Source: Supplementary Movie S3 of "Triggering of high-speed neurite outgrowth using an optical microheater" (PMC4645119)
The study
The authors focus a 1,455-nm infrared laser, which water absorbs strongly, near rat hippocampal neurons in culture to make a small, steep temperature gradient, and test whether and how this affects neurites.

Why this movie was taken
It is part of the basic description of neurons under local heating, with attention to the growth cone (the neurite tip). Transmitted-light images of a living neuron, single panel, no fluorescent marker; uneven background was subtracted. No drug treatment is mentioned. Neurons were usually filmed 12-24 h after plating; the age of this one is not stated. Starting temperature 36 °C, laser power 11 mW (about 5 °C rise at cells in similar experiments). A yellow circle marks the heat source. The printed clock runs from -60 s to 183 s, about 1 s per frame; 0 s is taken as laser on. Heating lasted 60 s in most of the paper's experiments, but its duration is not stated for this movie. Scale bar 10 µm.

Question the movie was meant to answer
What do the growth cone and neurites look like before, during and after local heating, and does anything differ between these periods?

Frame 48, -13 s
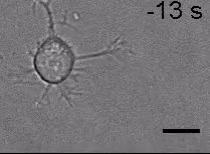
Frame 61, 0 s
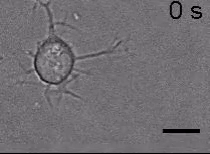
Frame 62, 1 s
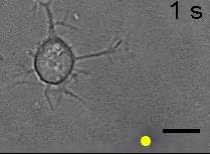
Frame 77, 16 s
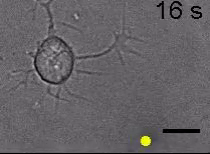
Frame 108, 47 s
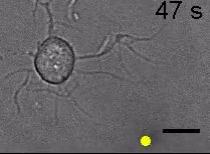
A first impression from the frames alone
Whole-cell protrusion switch within seconds of heat onset, including on the far side. Seen: after a minute of local turnover, the growth cone splays within 3-5 s of the heat mark appearing and its branching hub lies about 4 µm farther out by 16 s. Filopodia on several sides then lengthen together until about 50 s; the one beside the neurite goes from about 4 to 14 µm. No baseline episode was this widespread. Inference: a shared cell-wide cue (direct speeding of actin assembly, a calcium rise or a change in membrane tension) rather than local steering. Established: heat diffuses over these distances in milliseconds, so the lag of seconds belongs to the cell.

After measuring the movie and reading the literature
Heating makes a neuron extend on several sides
In this one neuron, laser heating made the growth cone fan out within about 3-6 seconds and fine protrusions on several sides, including away from the heat, lengthen at staggered times over the next half minute, a growth burst the source paper already describes.

What this movie cannot settle comes first: it is one cell, with no sham laser and no calcium, tension or cytoskeletal marker, so the cause is untested here.

What is seen is real but narrower than claimed. Heat arrives in the first heated frame, judged by background darkening at the source, while focus and position hold. The growth cone begins to fan at 4-6 s and about doubles its structure area by 45 s. The filopodium beside the neurite, at most 5.1 µm long before, kinks upward at about 3 s and reaches about 15 µm by 36-40 s. Of six regions, three change within 3-6 s, but only these two show net growth then. The far-left fan rearranges at 4 s, yet it was already expanding before heat. The source-facing sector passes its earlier reach at 13 s; far left, lower left and under the soma pass theirs at 32-33 s, the last after shortening first. This is staggered multi-side growth, not a whole-cell switch.

Repetition is limited. In confocal S1, three of five traced protrusions, two of them facing away, pass their earlier maximum at 10 s, one of those only briefly; the others do so late or not at all in a trace that loses dim tips. In S8, far-side growth with heat and not with flow is visible by eye, but two automatic measures failed to separate them. S2, S7 and S9 are ambiguous.

The favoured inference is shared warmth acting locally. The plotted field is still near 4 °C at 40 µm, so the far side is itself heated. Under weak heat, one cell grew asymmetrically, which the authors read as independent sensing. Microtubules grew faster in heat, and joint actin and microtubule inhibition nearly stopped elongation. Calcium contributes, but its signal ramps over tens of seconds, although heat dims the dye. Against a simple account, growth slows while heat continues, and the paper says polymerisation alone cannot explain this. A shared cue is not excluded.

The source paper (PMC4645119) holds the substance: this cell in Supplementary Fig S1b, growth at all angles in Fig 1, fastest growth in the first minute in Supplementary Fig S7, flow controls in Supplementary Fig S6 and a two-phase model in Fig 5d. Only the seconds-scale timing is left, from one cell, and S1 does not clearly repeat its order.

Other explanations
1. Cell-wide calcium rise, about 15%. For: heating raises calcium; EGTA and BAPTA-AM reduce elongation to 7.5 and 5.7 µm. Against: in S9 (1 cell) fluo-4 dips from 273 to 264-268 at onset and is back by about 8 s, then rises over tens of seconds; control traces in Supplementary Fig S8 also ramp rather than jump; EGTA-AM leaves elongation intact. Thermal dimming can hide a small early rise. 2. Membrane tension or another whole-cell mechanical cue, about 8%: untested. 3. Convection, about 2%: 8 of 8 cells in Supplementary Fig S6c grew more with heat than with stronger artificial flow (10.7 vs 2.7 µm). My own S8 strip measure rose with flow too (1.27 to 1.8; heat 0.95 to 1.6), possibly because of objects drifting through, so it gives no support. 4. Focus or contrast change, about 2%: sharpness steady, tips advance, growth also seen in confocal S1. 5. Chance burst, about 3%: not reached in 60 s of baseline here, but baseline is short and there is no sham; 151 unheated controls averaged 3.5 µm per minute with a tail to about 14 µm (plot read by eye).

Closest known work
Nearest: PMC4645119, the source (opened): same cell, same burst, growth away from heat, mechanism tests. Left as new: only per-second onset times and their stagger, in one cell. PMC8921355 (opened at passages): review restating accelerated actin and microtubule polymerisation and sliding, TRP-independent; no onset latency in the passages read. PMC4962095 (opened at passages): weak near-infrared heat gradients repel cortical axons through TRPV1 and calcium; steering in the opposite direction. PMC11082174 (not opened, abstract opening only): infrared heating in PC12 differentiation.

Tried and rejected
First ridge threshold used a patch containing the yellow mark and missed visible filopodia; redone. The redone version still missed the beside-neurite filopodium before about 25 s, and gave its onset as 38-44 s, so it was traced separately. S2 area counts gave no onset in 3 of 3 regions although branching is visible, so they are not used as negatives. S1 sector areas: toward 3 s, side 4 s, far 47 s, with the side total falling later; unreliable because dye dims and shapes thin. S1 tip traces jump when dim processes break in the mask; late values are not used. S8 area and texture measures did not distinguish heat from flow. Polar kymographs were too crowded to time single filopodia. Five searches found no closer seconds-scale report.

